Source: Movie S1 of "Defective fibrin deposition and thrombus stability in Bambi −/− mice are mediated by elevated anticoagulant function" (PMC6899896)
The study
The authors injure the wall of small arterioles in the cremaster muscle of living, anaesthetised mice with a pulsed laser, film what accumulates there by intravital microscopy, and test what BAMBI, a transmembrane protein present on platelets and endothelial cells and related to TGF-β type I receptors, does in thrombus formation.

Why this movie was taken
It compares one wild-type mouse (Bambi+/+, left panel, blue frame) with one mouse lacking BAMBI (Bambi-/-, right panel, red frame). Grey is brightfield. Green is platelets (DyLight 488 antibody to a platelet glycoprotein, GPIb); red is neutrophils (PE antibody to Ly6G); where both signals lie in the same region the overlay looks yellow. The labels were injected before the injury. Each panel has its own timer at top left (hh:mm:ss.000), running from about 0 to 3 min 20 s, roughly 1 s per distinct image. Scale bar 10 µm.

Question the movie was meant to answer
How do platelets and neutrophils accumulate at the injured site over time, and does this differ between the two genotypes?

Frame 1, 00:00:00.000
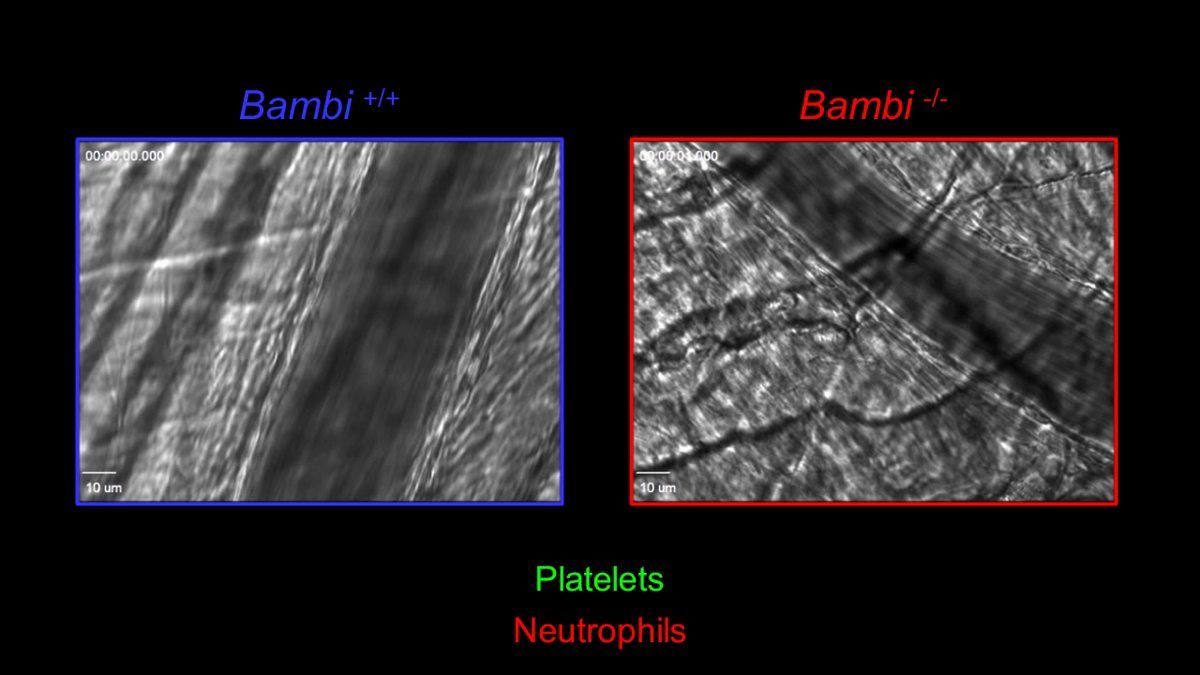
Each panel shows a living cremaster arteriole that carries blood past an intact wall and has not yet formed a thrombus. The wild-type lumen is roughly 45 µm across and the Bambi-/- lumen roughly 30 µm, so wall shear may differ between them. Red cells fill the lumen and absorb light, so it looks dark, and their blurring into streaks along the vessel axis fits fast flow. Endothelium lines the lumen, with smooth muscle outside it; the bright wavy lines along both borders mark this wall. Muscle tissue surrounds the vessels, and narrow, dark, probably blood-filled capillaries run near and across the Bambi-/- arteriole.

Healthy endothelium keeps platelets quiet by releasing nitric oxide and prostacyclin and by displaying thrombomodulin and heparan sulphate, which restrain thrombin. In other work with this laser model, injury activates the endothelium, tissue factor drives thrombin generation, and platelets and neutrophils then adhere. The experiment asks whether BAMBI, present on both platelets and endothelium, changes that balance; whole-animal loss alone cannot say which cell is responsible.

Neither genotype shows an anti-GPIb platelet or anti-Ly6G neutrophil deposit on the wall. Labelled cells should already be circulating, but single fast-moving cells would be too blurred or dim to register here.

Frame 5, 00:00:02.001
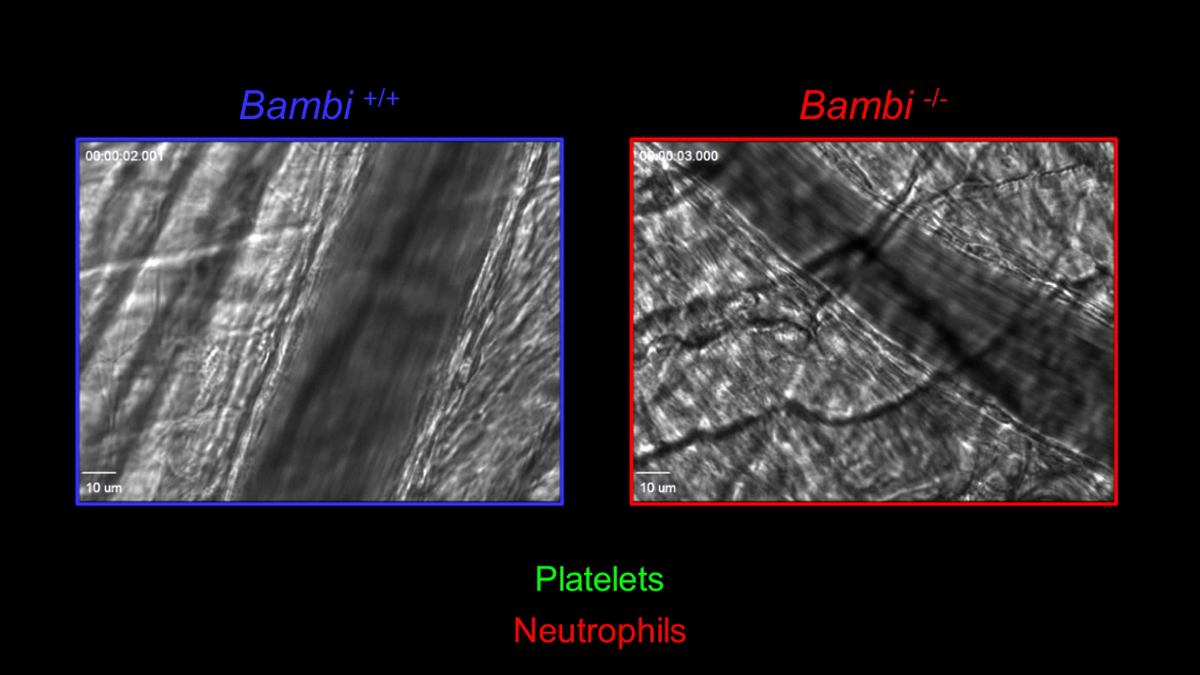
Neither arteriole has visibly begun to form a thrombus: both lumens stay open, the flow streaks persist, and no anti-GPIb platelet or anti-Ly6G neutrophil deposit appears on either wall. The wall shows no clear breach, and the vessels keep roughly the same calibre, so there is no sign of arteriolar spasm. If the laser has already fired, the endothelial response is still below what these labels reveal; the frames cannot tell this apart from a vessel not yet injured.

The Bambi-/- arteriole, its crossing capillaries and the surrounding muscle move together by roughly 10–15 µm, and the wild-type tissue shifts slightly. Because neighbouring structures keep their relative positions, this is movement of the whole preparation, probably from breathing, muscle twitch or repositioning, rather than a response of the vessel wall. No genotype difference in platelet or neutrophil accumulation can be read yet.

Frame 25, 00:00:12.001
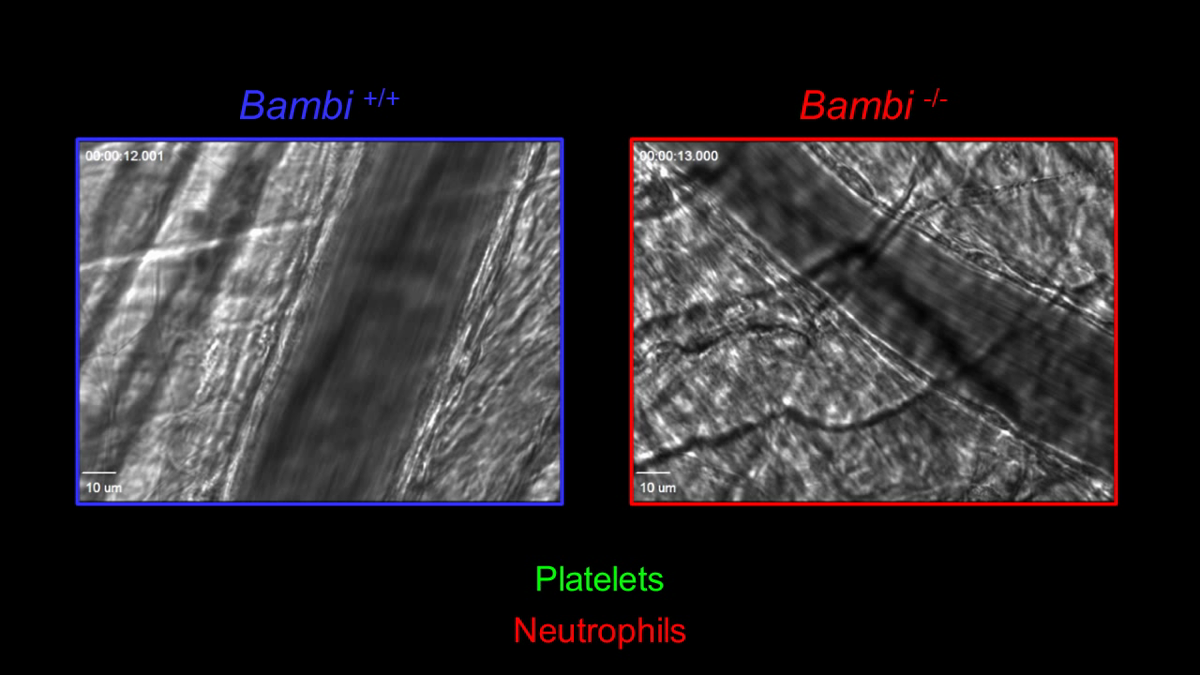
Both arterioles keep carrying blood past a wall with no visible thrombus. After about ten more seconds, neither genotype shows an anti-GPIb platelet or anti-Ly6G neutrophil deposit, and flow streaks still run along both lumens without narrowing or diversion. In other work with this laser model, platelets usually begin to collect within seconds to tens of seconds of injury, so this is probably a pre-injury baseline or the lag before thrombin and adhesion build up; the movie does not mark the laser pulse.

This quiet period would be a useful control only if fluorescence is already being recorded, which a field without deposits cannot show. If it is, then in these segments neither the antibodies nor the surgery has triggered visible adhesion, and loss of BAMBI alone has not made the endothelium visibly sticky. The Bambi-/- wall now looks sharper on one side as the tissue shifts slightly through focus, which is not evidence of wall remodelling.

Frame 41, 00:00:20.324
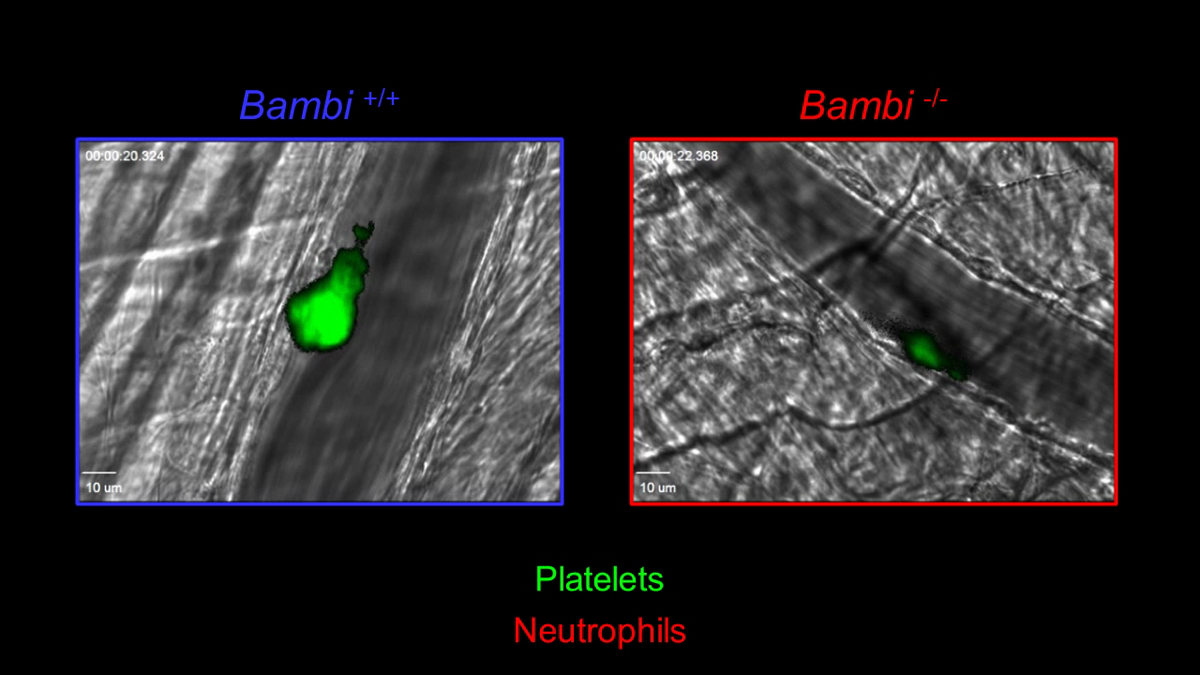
The wild-type arteriole now builds a platelet thrombus at one spot on its wall, and the Bambi-/- arteriole begins one later. In the wild type, platelets appear as a loose patch between 14.0 and 16.3 s, then pack within about 4 s into a bright mass roughly 20 µm across, with a thin tail along the wall that is probably drawn out downstream by flow. Such speed fits circulating platelets sticking to injured endothelium and recruiting others, probably through thrombin, ADP and thromboxane, though anti-GPIb reports platelet presence, not activation.

Bambi-/- platelets first appear between 20.4 and 22.4 s on that panel's own timer, as a smaller, dimmer deposit. The unmarked laser pulses and differing local flow prevent attributing this lag to genotype. Neither deposit shows anti-Ly6G signal, so platelets visibly accumulate before neutrophils, although in other work with this model neutrophils reached the wall before platelets (PMC4334884). Both lumens remain open.

Both timers skip irregularly just before the first wild-type deposit, so the earlier frames were probably a separate pre-injury sequence.

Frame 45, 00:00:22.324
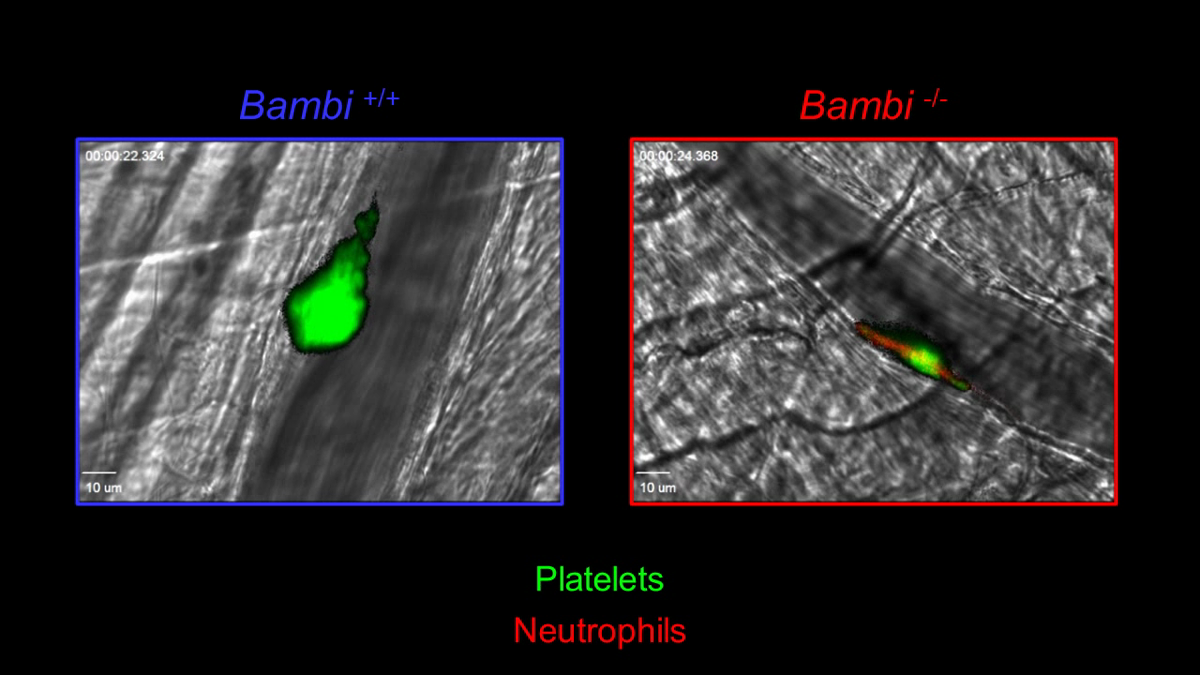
The Bambi-/- arteriole now carries anti-Ly6G signal at its injury site, while the wild-type thrombus still shows only platelets. Within about 2 s, the Ly6G signal appears as a thin band about 40 µm long hugging the Bambi-/- wall, and it overlaps a brighter, larger platelet deposit near its middle. Neutrophils are probably adhering to activated endothelium on both sides of the platelets; in other work with this model, they bind through LFA-1 and ICAM-1. However, the band is much longer than a resting neutrophil, so it may be several cells, a stretched cell, or non-specific signal from damaged wall. It needs to persist before counting as firm arrest.

Wild-type platelets keep adding to their mass, which widens by a few micrometres toward the lumen, while its tail stays attached. Both lumens remain open. The different injury times still prevent a fair genotype comparison, and my "platelets before neutrophils" order holds in the Bambi-/- vessel by only one or two images.

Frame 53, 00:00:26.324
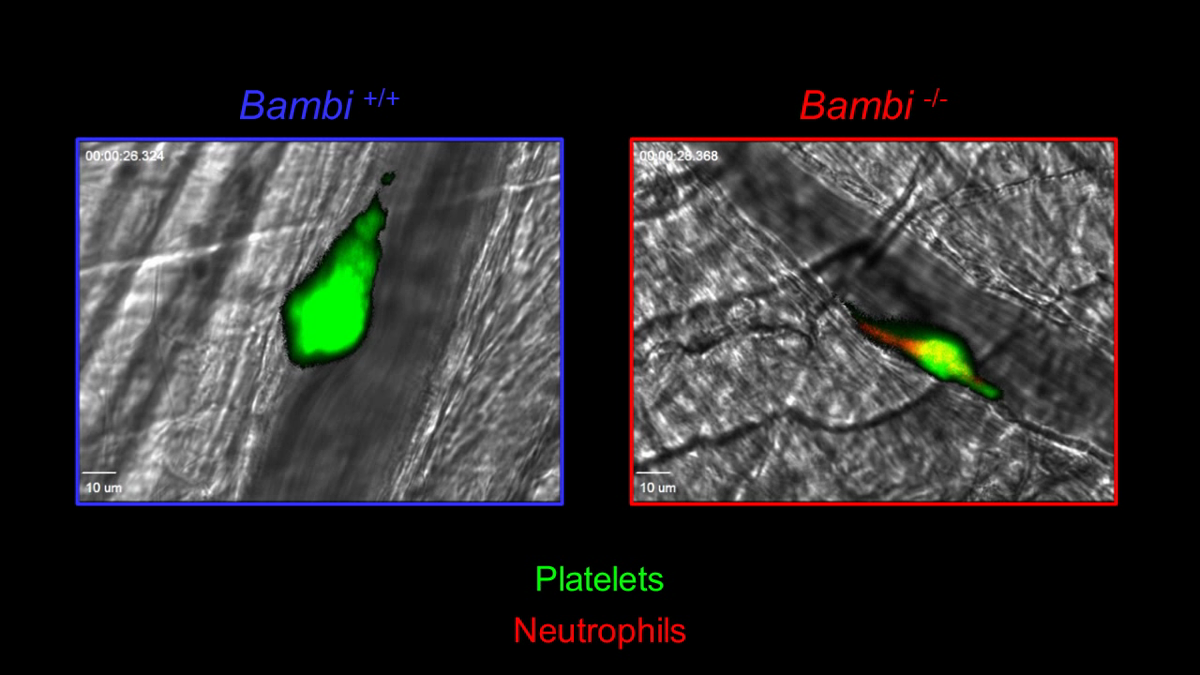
Both thrombi are now growing fast. Over about 4 s, the Bambi-/- platelet deposit more than doubles in area: its core swells to roughly 15 µm, bulges into the lumen and extends along the wall at one end. Newly bound platelets probably release ADP and thromboxane and, with thrombin, capture more from the stream.

Its Ly6G band stays in place, without visible rolling or washing away, which strengthens the case for arrested neutrophils, though cell outlines remain unresolved and damaged-wall signal is still possible. More of the platelet core now overlaps Ly6G: platelets may be piling over the neutrophils or binding them. Bleed-through is less likely, because the bright wild-type mass shows no Ly6G, assuming matched settings.

Wild-type platelets gain less in proportion, about 40%, but more in absolute area. They extend the base by about 3 µm and the tail by about 11 µm downstream. A small cluster just beyond its tip is probably attached rather than a released embolus, since it stays for about 2 s. Both lumens remain open. About 6 s after first appearance, Bambi-/- platelets cover less than half the wild-type area, roughly 260 against 560 µm², and only the Bambi-/- deposit carries Ly6G. Smaller platelet accumulation and earlier Ly6G therefore go together here, in vessels that differ in calibre.

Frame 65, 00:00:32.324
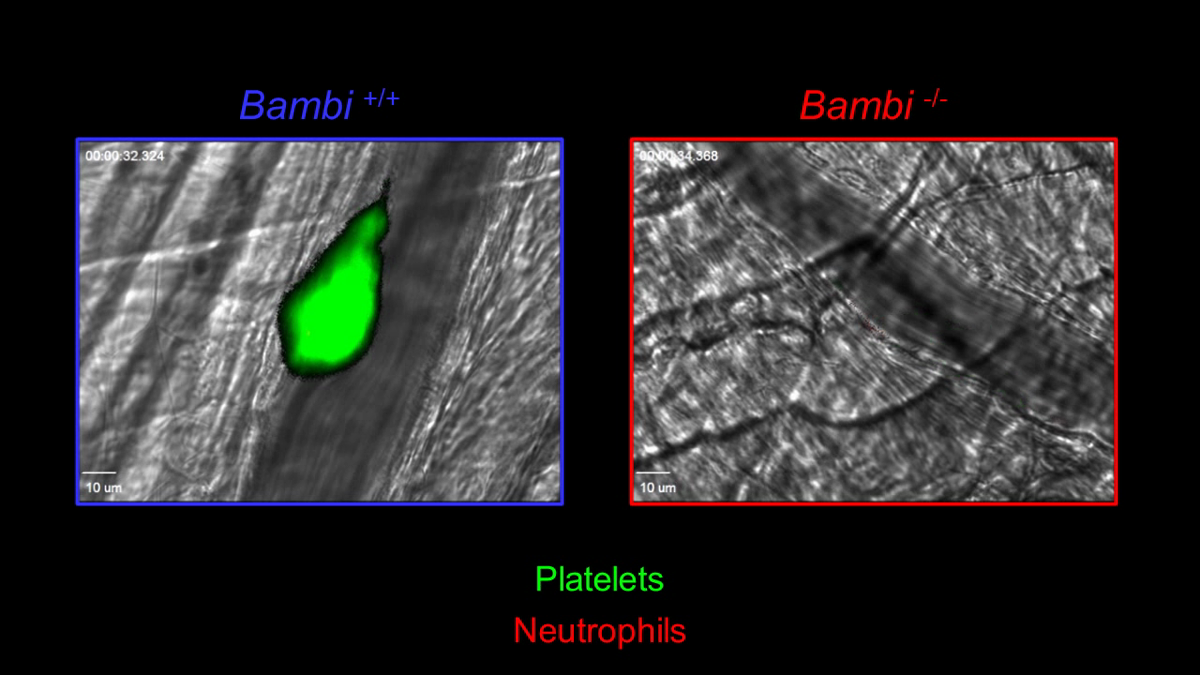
The Bambi-/- thrombus probably embolises as a whole. Over about 4 s its platelet mass lengthens along the wall to roughly 55 µm and bulges further into the lumen; within the next 2 s almost all anti-GPIb and Ly6G signal disappears, leaving a faint Ly6G trace on the wall. A young clot growing into fast flow meets rising drag, which probably exceeded the strength of its still poorly anchored base. The frames do not catch it leaving, so brief fluorescence dropout remains possible, although the tissue stays in focus; lasting absence or regrowth from a small deposit would support detachment.

Neutrophil signal going with the platelets suggests the two were bound together, so my case for firm neutrophil arrest on endothelium, and for damaged-wall staining, is weakened.

Wild-type platelets hold, extending the base by about 3 µm and thickening, still without Ly6G. The small cluster beyond the tail tip is no longer distinct, having detached or joined the tail. One embolic event cannot establish that BAMBI loss destabilises thrombi.

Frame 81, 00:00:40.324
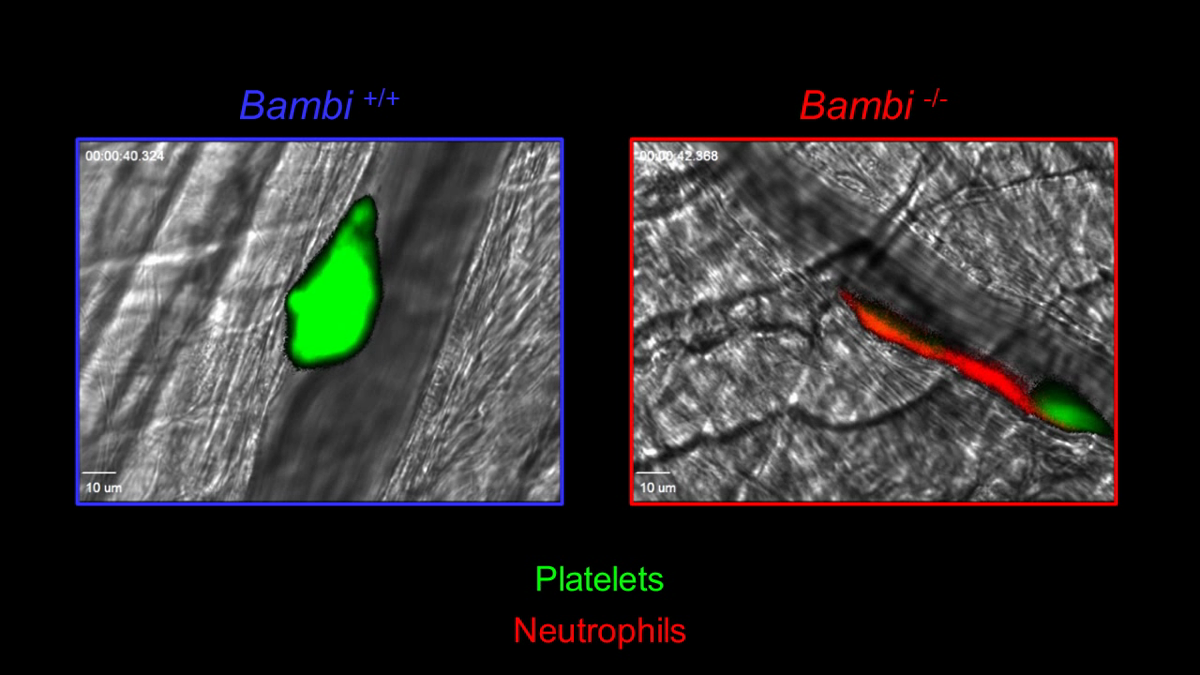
The Bambi-/- injury rebuilds its thrombus from small wall deposits, supporting my reading that the first one embolised rather than briefly lost fluorescence. Separate platelet foci appear within about 2 s and merge into a strip roughly 30 µm long, so the injured wall is still adhesive, probably with thrombin and bound ligands remaining.

Ly6G signal then spreads from its faint residual trace into a band about 70 µm long in some 4 s. Such speed and length suggest several circulating neutrophils captured on platelets or endothelium, perhaps stretched by flow, although cells remain unresolved. Over the last 2 s the platelets vanish from the middle and a bulging mass appears about 35 µm farther along the wall: they either slid downstream or detached as new ones attached. The neutrophil signal now occupies wall with little platelet signal, reviving the case for endothelial adhesion.

The wild-type tail thins, leaves a small cluster behind, then loses it, probably as a micro-embolus. Its main mass stays anchored and Ly6G-free.

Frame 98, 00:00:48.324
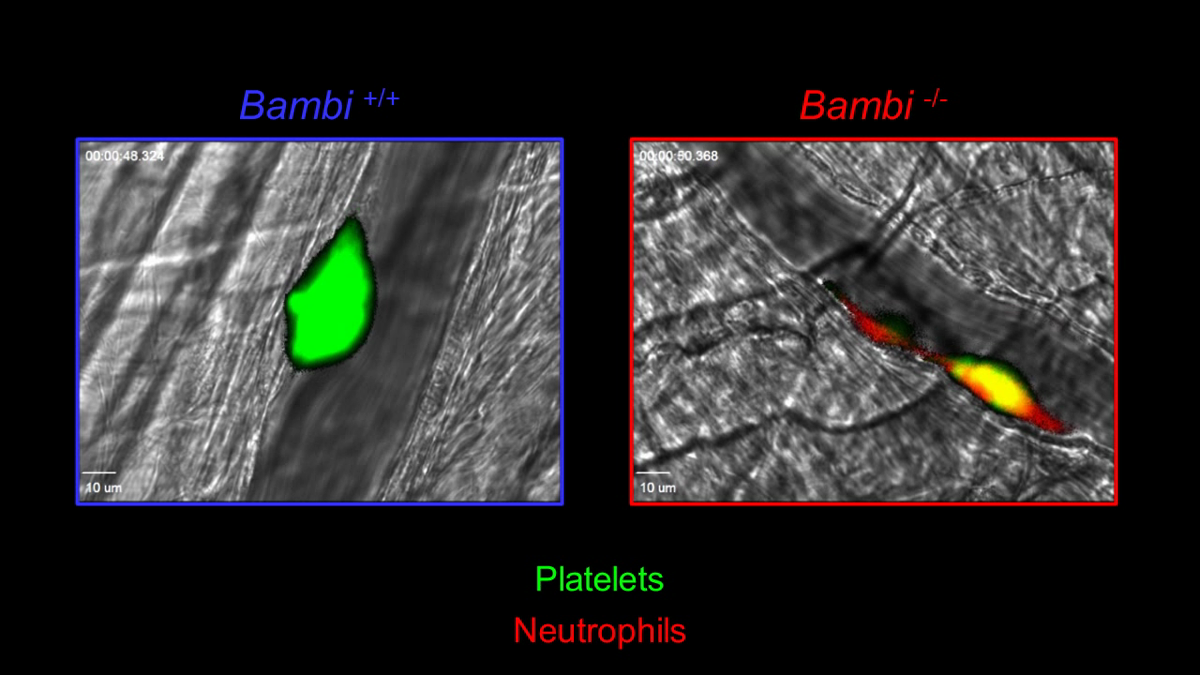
The Bambi-/- thrombus turns over again and rebuilds as a mixed platelet-neutrophil aggregate. Its distal platelet mass vanishes within 2 s, probably as another embolus, while new platelets collect about 30 µm nearer the original deposit. Over the next 2 s this mass enlarges and Ly6G comes to overlap most of it, while the Ly6G band behind it thins and dims. Neutrophils may be shifting along the wall into the platelets or arriving from blood; P-selectin-PSGL-1 and GPIb-Mac-1 bonds could hold them, but projected overlap does not prove contact.

The aggregate then creeps roughly 5-10 µm toward its Ly6G-rich end, probably dragged by flow, or gaining cells there and losing them behind. Small new platelet foci on the vacated wall show that it remains adhesive. The thinning band weakens my case for firm neutrophil arrest on endothelium.

The wild-type thrombus has stopped growing and begins to shrink, losing about 14% of its area in 8 s. Most of the loss is at the tail, which necks and loses about 8 µm, probably as a second micro-embolus; its anchored core, with no visible Ly6G, dims slightly. In other work, non-occlusive thrombi likewise grow rapidly and then shrink (PMC13004377).

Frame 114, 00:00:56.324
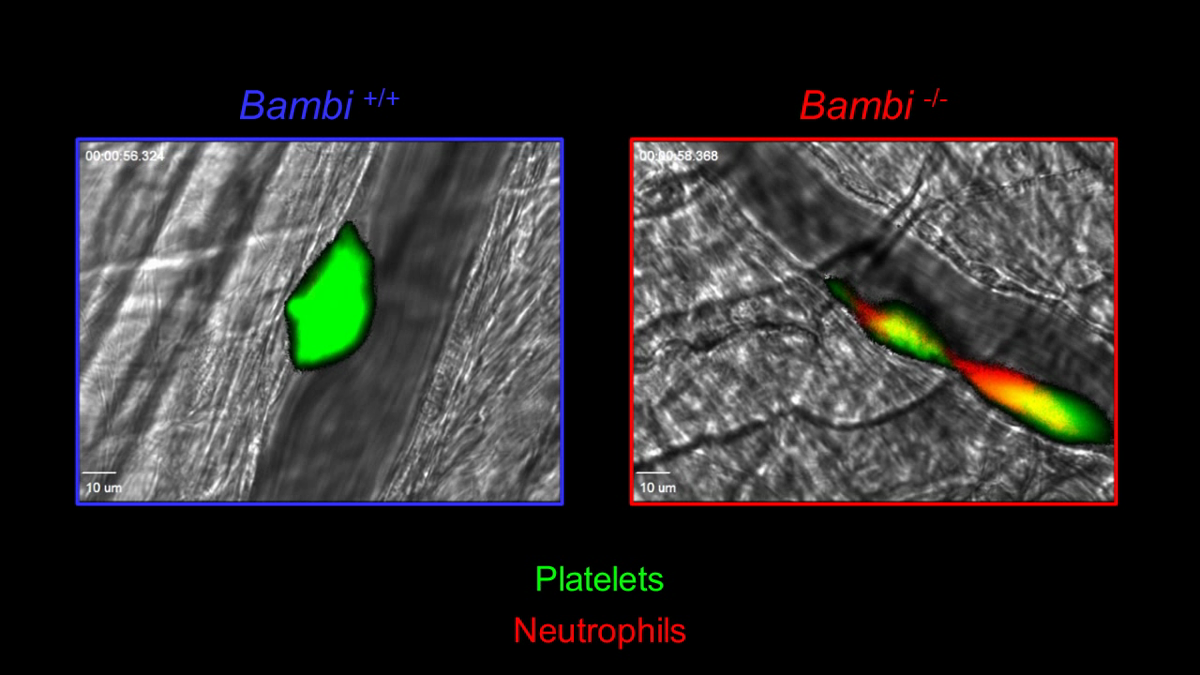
The Bambi-/- injury now grows a second mixed aggregate on the wall vacated earlier. Over about 6 s, platelets build on the lumen side of the persistent Ly6G band into a bulge about 25-30 µm long, and Ly6G then overlaps much of it. Wall-held neutrophils may be capturing platelets, or both cell types may be binding the same injured endothelium. The band's persistence partly restores the case for neutrophil arrest. Another small platelet focus thickens at the far end of the injury.

The older aggregate broadens slightly for about 6 s, then within 2 s stretches along the vessel to the edge of the view. Its Ly6G-rich tip is replaced by platelets, leaving Ly6G richest behind. Flow probably dragged loosely packed platelets past better-anchored neutrophils, though new platelets may have joined the far end; detachment is not seen.

At similar age, about 40 s after first platelets, the wild-type thrombus stays compact, anchored and Ly6G-free, losing only a sliver of its tip. Both vessels still flow.

